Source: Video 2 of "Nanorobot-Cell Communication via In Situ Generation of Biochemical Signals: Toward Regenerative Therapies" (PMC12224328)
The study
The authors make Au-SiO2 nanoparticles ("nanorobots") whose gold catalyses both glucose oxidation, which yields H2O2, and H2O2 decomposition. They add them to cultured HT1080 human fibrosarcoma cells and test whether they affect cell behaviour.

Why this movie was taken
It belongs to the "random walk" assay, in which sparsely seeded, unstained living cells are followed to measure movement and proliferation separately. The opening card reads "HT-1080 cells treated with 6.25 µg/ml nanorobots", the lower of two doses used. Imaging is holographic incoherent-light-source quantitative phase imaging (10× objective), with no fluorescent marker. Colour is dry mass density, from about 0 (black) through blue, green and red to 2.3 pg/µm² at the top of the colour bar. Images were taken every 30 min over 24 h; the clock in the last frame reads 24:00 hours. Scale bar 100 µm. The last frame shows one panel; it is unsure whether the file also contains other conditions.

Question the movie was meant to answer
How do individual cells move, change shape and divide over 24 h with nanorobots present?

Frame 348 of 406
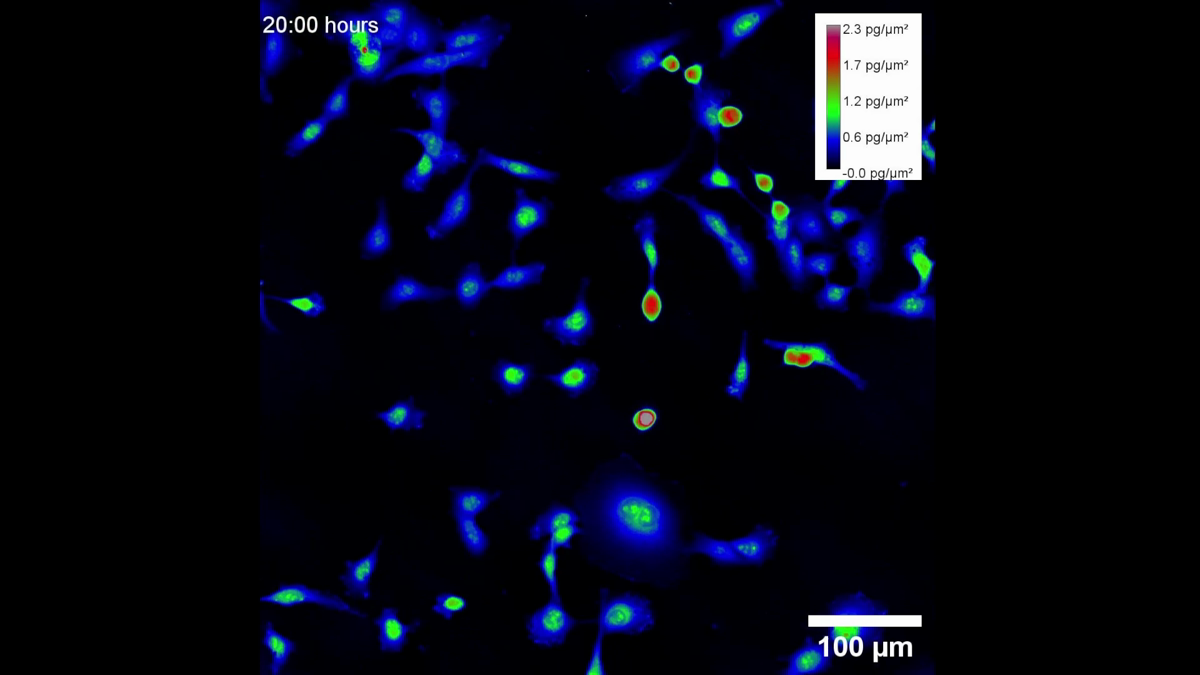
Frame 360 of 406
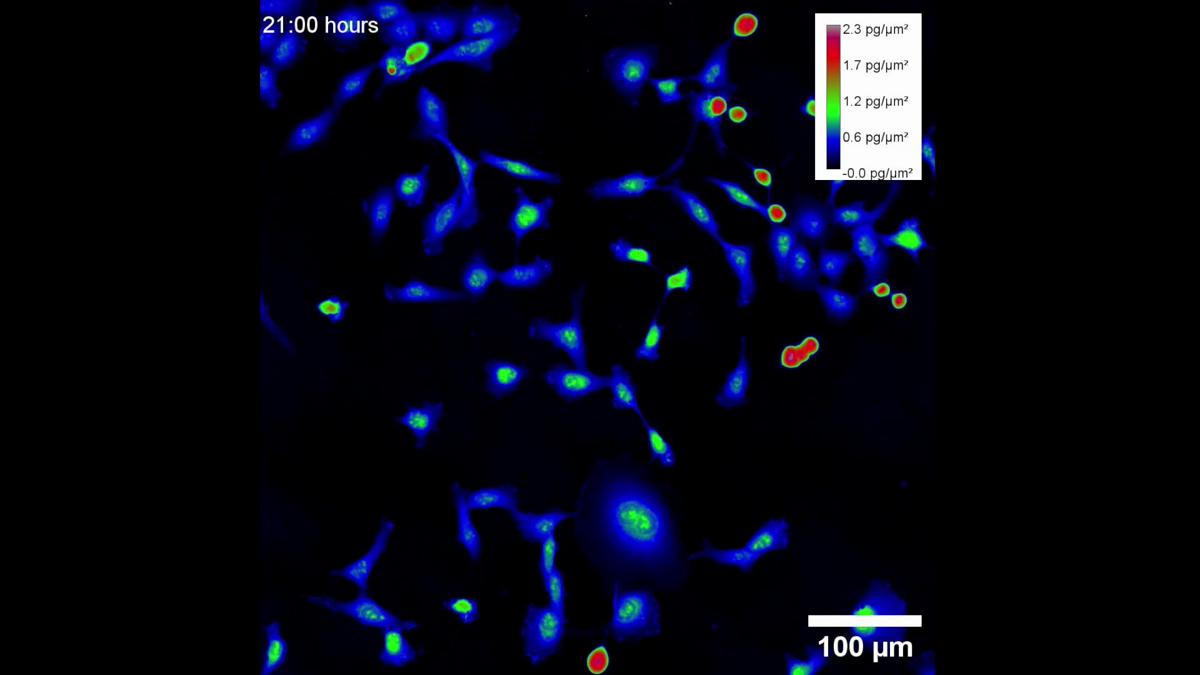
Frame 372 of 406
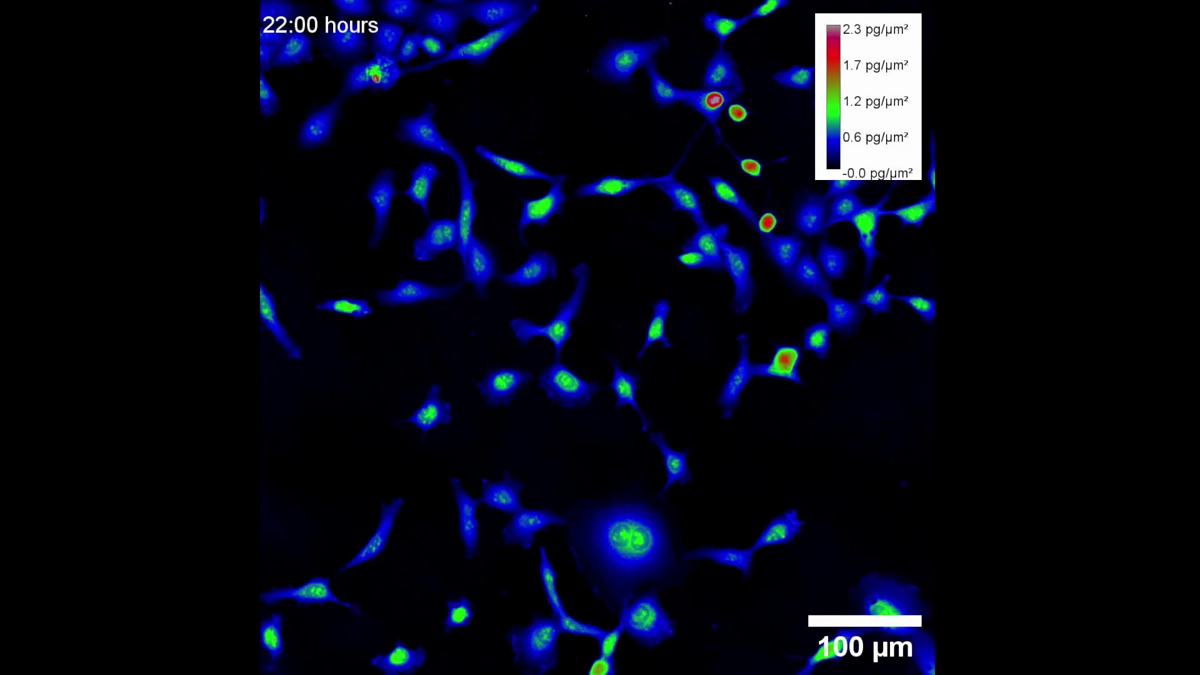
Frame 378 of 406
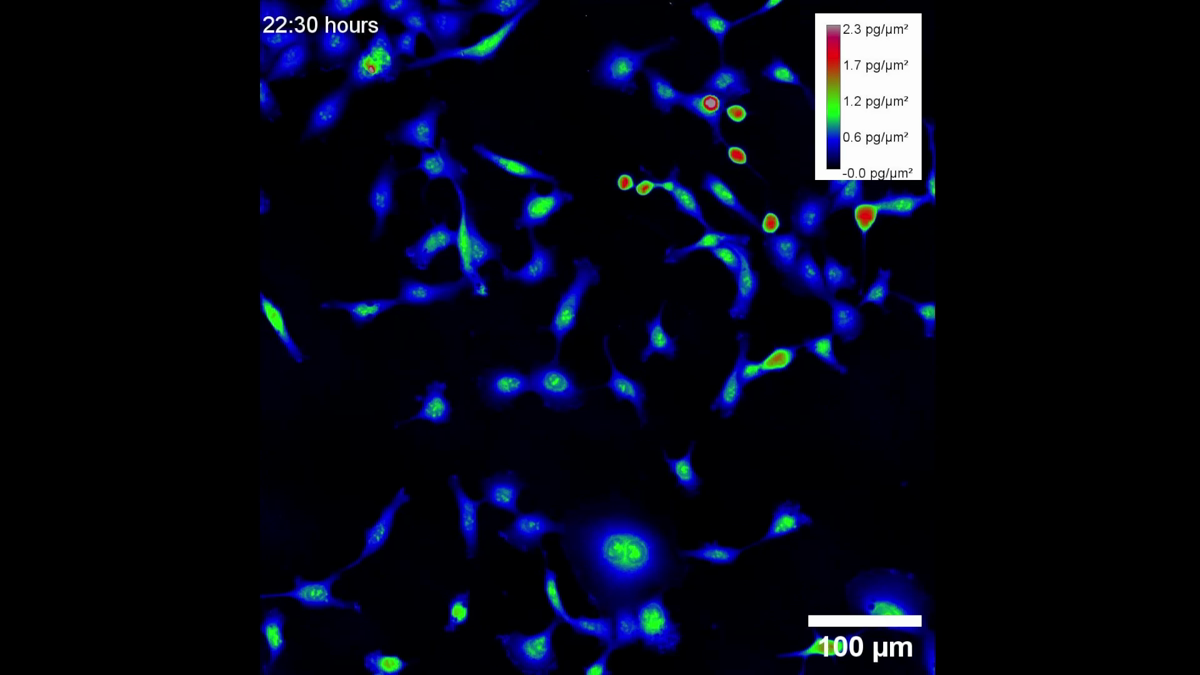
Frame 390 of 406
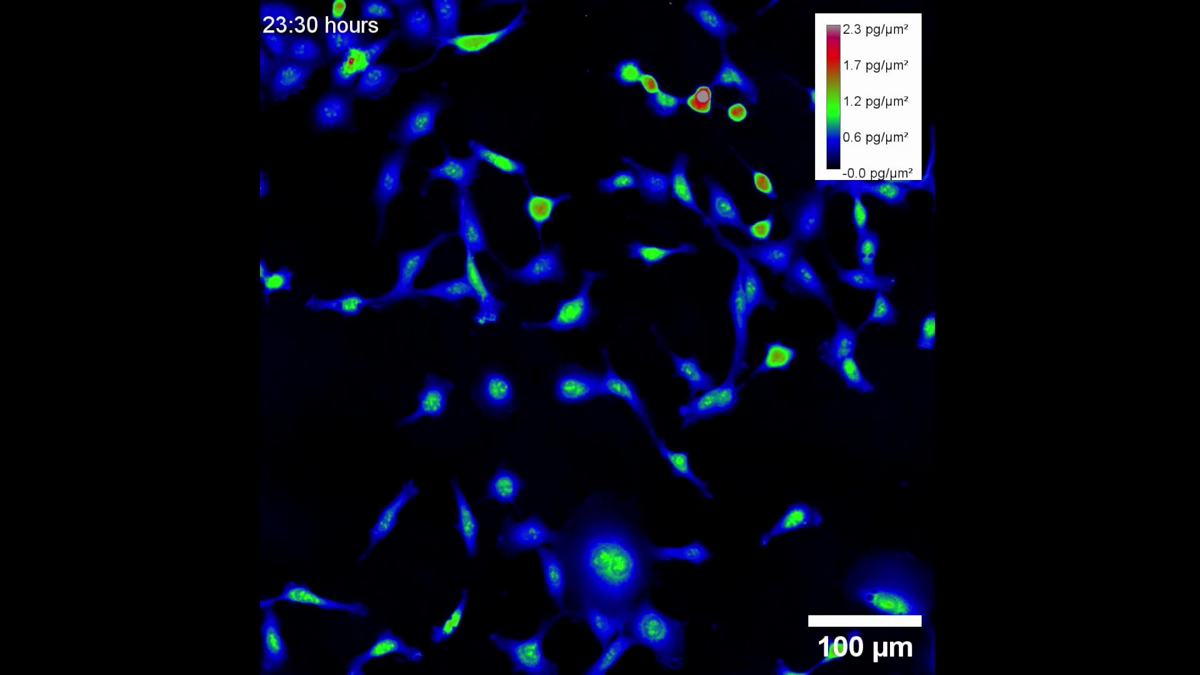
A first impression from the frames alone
Slow respreading seems to be shared by sister cells, while a neighbouring sister pair recovers normally. Seen: near 20:00-21:00 several mitoses finish close together. One daughter pair flattens within about an hour. Two other pairs stay compact and dense at about 1.5-2.3 pg/µm² until 23:00 or later. Both members of each delayed pair are slow, although they later diverge: one becomes a spindle, one gains a tail and thickens again, one stays round, and one overlaps a contracted cell. Notes report that two measurable bodies keep or gain mass, which argues against lysis. Inference: delay by pair beside normal daughters points to something passed on from the mother, such as damage before mitosis, particle load, or incomplete mitotic exit or abscission. A dish-wide particle effect fits less well. Only two pairs are involved and their lineages are partly obscured.

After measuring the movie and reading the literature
Sister cells are slow together after dividing
In one 24-hour film of tumour cells given nanoparticles, both sisters stayed small and dense for at least 1.5 hours after 3 of about 44 divisions, and sisters resembled each other more than nearby unrelated newborns did; the cause, and any role of the particles, is untested.

What cannot be tested comes first: there is no untreated time-lapse, no marker of damage or death, and the only other movie has no cells. Cause and any particle effect are open.

After mitosis most of these fibrosarcoma cells flatten within one to three 30-min images, though some early newborns stay fairly compact. The finding says two late sister pairs stay dense together while a neighbouring pair recovers. That is confirmed. Two mothers at the upper right give four bodies at 20.0-20.5 h (one mother link is inferred). Pair A's isolated daughter keeps an area of 193-223 µm² to 24 h. Pair B's daughters stay compact until about 22.5 h; one then becomes a spindle. The pair just above flattens by about 21 h. A third slow pair was found, making 3 of about 44 divisions.

I then compared sisters with unrelated newborns close in time and place. In 23 cleaned tracks the density 1.5 h after division differs by 0.16 pg/µm² between sisters and 0.45 between near unrelated cells (p = 1e-4). Without the slow pairs this shrinks to 0.14 against 0.21 (p = 0.007), and was p = 0.08 before two tracking errors were removed. The 13 early pairs alone do not show it (p = 0.08), and two early pairs are split at a strict threshold. Sister agreement is thus carried mainly by late divisions.

The two measurable bodies gain 10-17% in mass over 3-4 h, so lysis is unlikely for those two; a third shows no gain while it spreads, and the fourth overlaps a neighbour.

What sisters share is unclear. In pair B a thread joins the two from 20.5 to 22.0 h; once it is gone one cell shifts about 15 µm and the other flattens. A tense bridge may hold that pair, but other sisters spread while joined. Inherited damage is possible, and all slow pairs were born late, but the lateness is weak (3 of 10 against 0 of 13 tracked, p = 0.07) and the sister of pair A's mother apparently gave normal daughters.

The paper does not discuss these bodies. Its Fig 6B shows similar dense groups in the untreated field at 24 h, which speaks against a particle-specific effect, although a still gives no duration. Sister agreement in arrest is known (PMC5364389). What is left is the same kind of agreement for flattening time, in one field of one treated culture.

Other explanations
1. Shared mechanics: bridge, tether, or birth against a neighbour (25%, overlaps with the best reading). For: in 3 of 3 slow pairs one member touches another cell; thread loss precedes spreading in pair B. Against: the other member lies on bare substrate and is also compact; normal pairs also touch neighbours.
2. Inherited damage, p21 or particle load (15%). For: sister agreement; 3 of about 16 followable late divisions against 0 of about 26 earlier (p about 0.05 by my arithmetic, post hoc; in the tracked subset 3 of 10 against 0 of 13, p = 0.07). Against: no marker, no mitotic delay in slow mothers, a 1.5-h mitosis gave normal daughters.
3. Ordinary HT1080 variation without particles (30%, compatible with 1). For: Fig 6B's untreated 24-h field has similar groups of small dense bodies, and a compact pair of unknown origin is already present at 0 h and stays dense for hours, one member then dividing. Limit: the still cannot show duration.
4. Early cell death (10%). Pair A right is round and smooth to the end. Against: mass rises; two of four bodies later change shape.
5. Entosis (10%). Pair A left and the third pair overlap neighbours that later round up; summed phase (1.8 + 0.7) explains the saturation without engulfment.
6. Display artefact (<2%): bodies persist over 7-9 distinct time points.

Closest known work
Nearest opened: PMC5364389 (passages). Mother p21 passes to daughters; sister G1 p21 correlates at R = 0.81; both sisters arrest in 16% of divisions, one in 14%. Same: an outcome shared by sisters and set before mitosis. Differs: cell-cycle arrest in non-transformed cells, with markers.
PMC6299096 (passages): sister fates agree in colon cancer cells and proximity does not explain it. Differs: division and death times.
PMC5505699 (passages): weakened mitotic adhesion lets one or both daughters stay round and enter neighbours; Rap1 controls post-mitotic spreading. Differs: epithelial cells, engulfment proven.
PMC10104879 (abstract only): mitotic integrins cannot reinforce attachment. PMC10778383 (abstract only): HT1080 cells differ in blebbing form within one culture.
Left as new: sister agreement in the time to flatten after mitosis, in 23 tracked pairs from one treated field. I did not find it in the searches made, which cover only titles and abstracts of open papers.

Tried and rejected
Earlier estimate of p about 2e-5 for three concordant pairs: kept only as a check, since it assumes about 44 fully followed pairs; replaced by the sister test. First automatic run included two tracking jumps (events 9, 22) that made false split pairs; dropped after viewing. With them p was 0.0007 for all pairs and 0.08 without the slow pairs, so the result outside the slow pairs depends on that cleaning. Prolonged mitosis: not seen in slow mothers. Small daughters: measurable masses are near those of other newborns, but the third pair's rounded mother was light (379 pg; other rounded mothers 430-713), so small size is not excluded there. Sister mothers: not supported. My earlier statement that nearly all newborns flatten within an hour was too strong and is withdrawn. Counting dense bodies in Fig 6B was by eye; figure files were not available to the script.

